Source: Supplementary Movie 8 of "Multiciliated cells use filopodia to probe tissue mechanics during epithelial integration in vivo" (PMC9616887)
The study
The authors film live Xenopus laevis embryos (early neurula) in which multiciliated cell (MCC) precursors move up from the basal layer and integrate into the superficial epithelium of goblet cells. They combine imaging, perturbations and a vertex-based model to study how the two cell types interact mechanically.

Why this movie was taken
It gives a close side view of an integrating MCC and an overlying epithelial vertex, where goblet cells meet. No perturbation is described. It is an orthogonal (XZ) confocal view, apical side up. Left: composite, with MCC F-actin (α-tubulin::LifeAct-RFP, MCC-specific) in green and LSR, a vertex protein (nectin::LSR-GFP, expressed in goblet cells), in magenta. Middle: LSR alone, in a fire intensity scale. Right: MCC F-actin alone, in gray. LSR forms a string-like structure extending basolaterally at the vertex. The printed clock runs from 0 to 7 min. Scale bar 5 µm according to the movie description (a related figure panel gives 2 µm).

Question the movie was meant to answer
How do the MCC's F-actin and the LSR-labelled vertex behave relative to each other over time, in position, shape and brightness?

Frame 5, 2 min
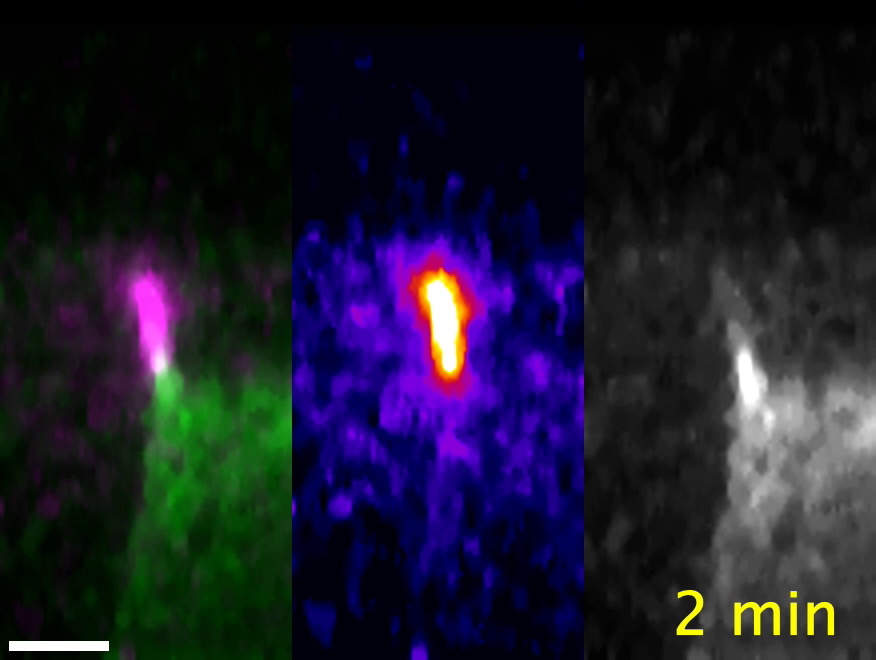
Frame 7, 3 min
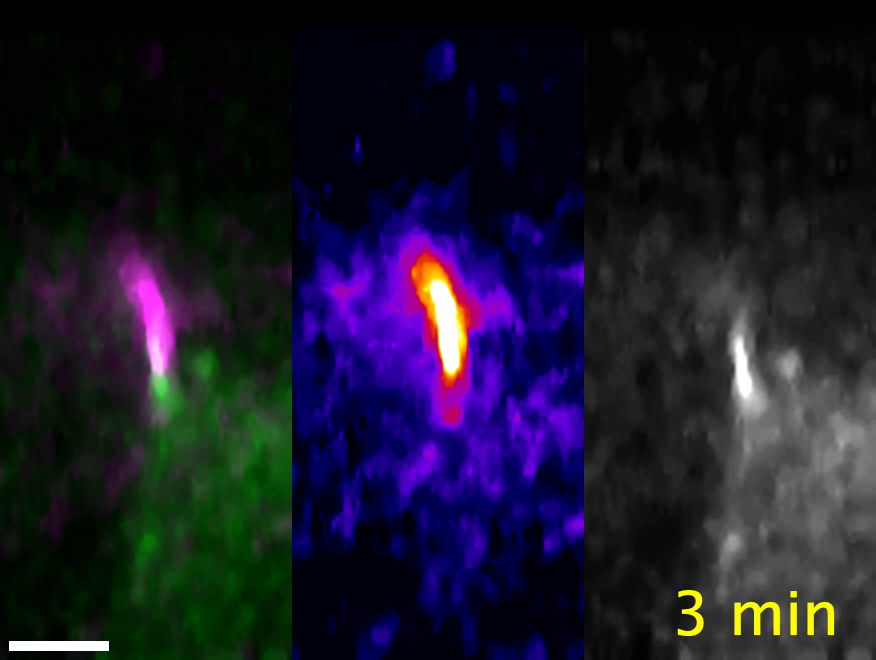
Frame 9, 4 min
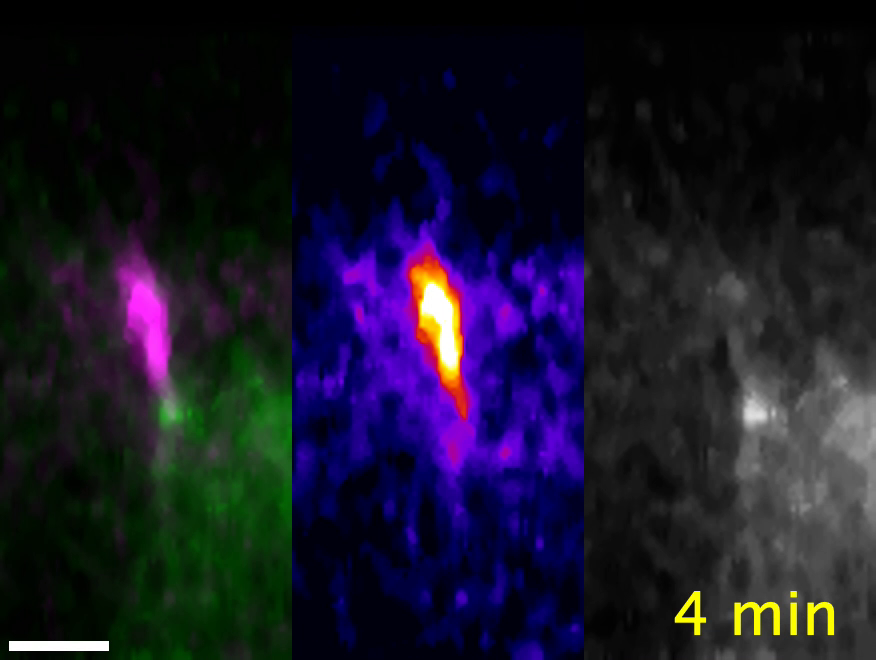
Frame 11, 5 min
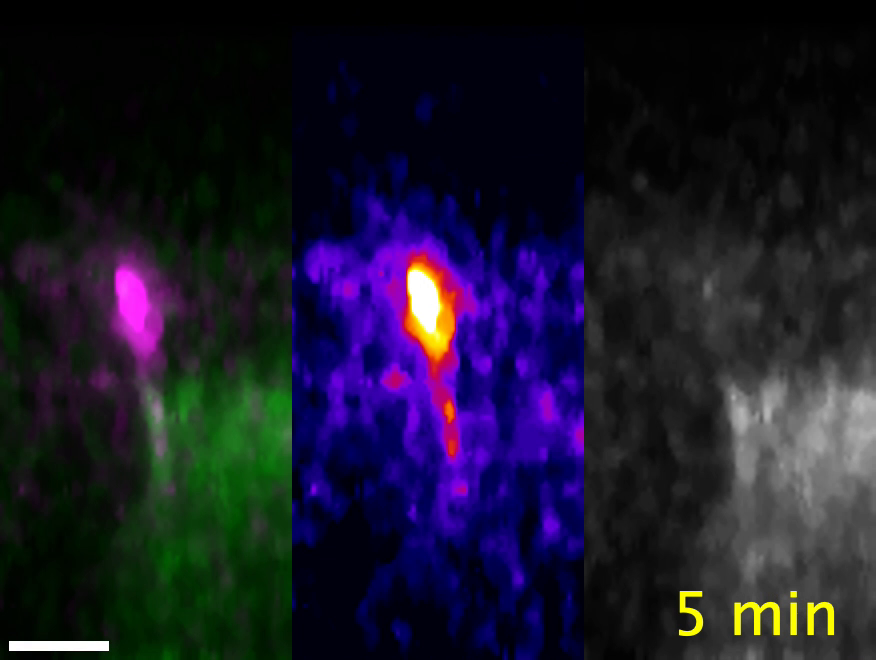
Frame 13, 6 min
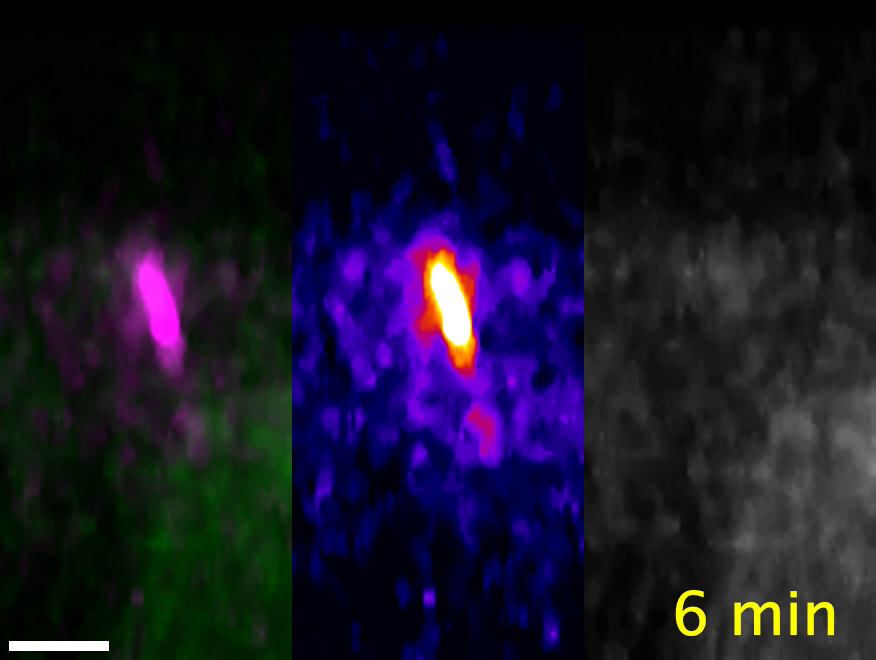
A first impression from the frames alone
The largest vertex extension accompanies a switch of MCC actin from a spike along the string to a band along the shoulder and flank. Seen: while actin forms a narrow spike (frames 6-7), the vertex grows only a dim tail. At frame 8 the spike has dispersed into a shoulder band, and the bright LSR string is at its longest. At frames 10-11 actin again occupies the shoulder and then the flank while the thin tether reaches deepest. Spike brightness is therefore a poor predictor of vertex length; where the actin is may matter more. Inference: the spike may make or renew attachment, and the shoulder cortex may carry the pull, like a grip-then-haul cycle. A delay between spike contraction and LSR filling, or LSR flow without load, could give the same sequence.

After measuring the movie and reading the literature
Vertex stretches most after the actin spike fades
In one filmed contact (1 of 1 in this movie), the epithelial corner held by a multiciliated cell stretches furthest after the cell's bright actin spike has faded, but the paper already plots this, and neither of two contacts in another movie showed actin moving to the cell's shoulder.

What the claim needs is missing: many contacts scored for spike and shoulder, a myosin or force reporter with LSR, or cutting. So cause is untested. Seen is one event, plus two contacts in Movie 7, and neither repeats it.

A multiciliated cell (MCC) rising toward the epithelium touches the LSR string below a vertex. The first reader saw an actin spike turn into a shoulder band as the string lengthened most, and suggested that the spike grips and the shoulder hauls.

Loss of the spike is real: 240-265 in frames 6-7, 75 in frame 8, and low afterwards. Saturation before frame 8 obscures its true shape, but the authors' curve falls too. Leaving the section is unlikely, because stacks were maximum-projected and the 3D rendering lacks a bright spike at 3.5 min.

The rest needs correcting. At frame 8 the bright core is longest, but the vertex extends furthest at frames 10-11, and length was already rising while the spike was bright. The shoulder gains no actin at frame 8: 1.04 of body signal, against 1.01-1.03 in frames 1, 2 and 5. A thin band stands out at frames 8 and 10, not 9 or 11, and its contrast does not track length in any of 18 settings. Detrended, spike and length are unrelated (rho -0.23, p 0.50), although their step changes are opposed (-0.61, p 0.06).

In Movie 7's right contact the string lengthens with a compact actin foot; in the left the spike withdraws without lengthening. The second result also counts against my preferred account, as does the right string staying long once its actin has faded.

The paper largely covers the observation. Fig. 2f plots actin falling while the vertex lengthens, Fig. 2g draws pulling by a broad foot, and the text describes contact, retraction and cortical accumulation. Myosin II appears first at filopodium bases. Over nine averaged events actin is nearly flat up to peak length, so this movie's decline is not typical.

I favour an ordinary filopodial pull ending in a thin tether (about 55%), as inference. Retreat of the MCC before the peak was not detected, so what pulls at frames 10-11 is open. Cultured-cell work ties filopodial adhesion to basal myosin and lamellipodial cycles. A pulsed shoulder pull is not excluded, but has no significant support here.

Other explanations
1. Unrelated trends (about 25%): spike actin declines while length rises with time. For: length vs time rho 0.85, detrended spike-length link -0.23; body signal falls from 122 to about 96-107 by frames 6-9. Against: the drop at frame 8 is abrupt, frame 4 shows a reversible one, and step changes in spike and length are opposed (-0.61, p 0.06).

2. Grip-then-haul, a separate shoulder cortex carrying the pull (about 8%). For: band contrast is high at frames 8 and 10, step changes fit the order weakly, and myosin II first appears at filopodium bases. Against: shoulder actin does not rise, the band is weak at frames 9 and 11, band vs length is null, and 0 of 2 Movie 7 contacts repeat it. Not tested with myosin.

3. LSR redistribution without load (about 12%, can coexist). For: total LSR nearly constant at frames 7-9 while the bright core lengthens; the Movie 7 string stays long after actin fades. Against: a tail drawn out, then a separated spot on the MCC side.

4. The spike merely left the section at frame 8: largely rejected. Methods say stacks were resliced and maximum-projected, and the 3D rendering at 3.5 min lacks a bright spike. Projection depth is not given.

5. Display clipping exaggerates the change of shape: partly true. Frames 1-7 saturate, frame 8 does not, but the authors' intensity plot falls as well.

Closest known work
Nearest: PMC9616887 (source, opened): same event and same actin-versus-length plot, plus cortical build-up and myosin at filopodium bases. Left as new: only a separate description of shoulder actin in 1 event, which my measurements do not tie to length.

PMC6689027 (opened): myosin IIA at filopodium bases supports adhesion and lifetime; pulling can also leave a tether lacking F-actin. Same idea of basal contractility bearing load; differs in cultured cells and fibronectin beads.

PMC4167701 (opened, abstract and introduction passages): filopodial adhesions mature only with local lamellipodium cycles; blocking myosin light chain kinase suppresses this. Closest to a spike-then-cortex order; differs in being cell-matrix adhesion.

PMC8960877 (opened in passages): filopodia pull by actin twisting, buckling and retrograde flow. Its reference list names Bornschlögl 2013 PNAS, 'Filopodial retraction force is generated by cortical actin dynamics and controlled by reversible tethering at the tip', close to grip-then-haul by its title; searched for, not found, not read.

PMC5668372 (abstract only): platelet filopodia pull hand over hand on fibrin.

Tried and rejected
Repeated or spliced frames: none. Spike leaving the section: largely rejected. A rise in shoulder actin at frame 8: not found. Band contrast as predictor of length, 18 settings: null. Spike leading length by one frame: rho 0.44, p 0.11 over all 16 frames, not significant. MCC retreat before peak length: not detected. Movie 7 as a repeat: 0 of 2 contacts, limited by dimming and 3D rendering. Movies 3 and 13 show long LSR strings near MCCs, but their clocks advance in steps of about 2 min or more, too coarse. Movie 4 labels LSR in the MCC and Movie 14 shows myosin without LSR. Some automatic deepest-spot values in a check (for example frame 15) picked up distant specks and were not used.

Not run: a spike/shoulder split of the nine averaged events (images not available), any cutting or myosin test, and viewing of Supp. Figs 6 and 8.

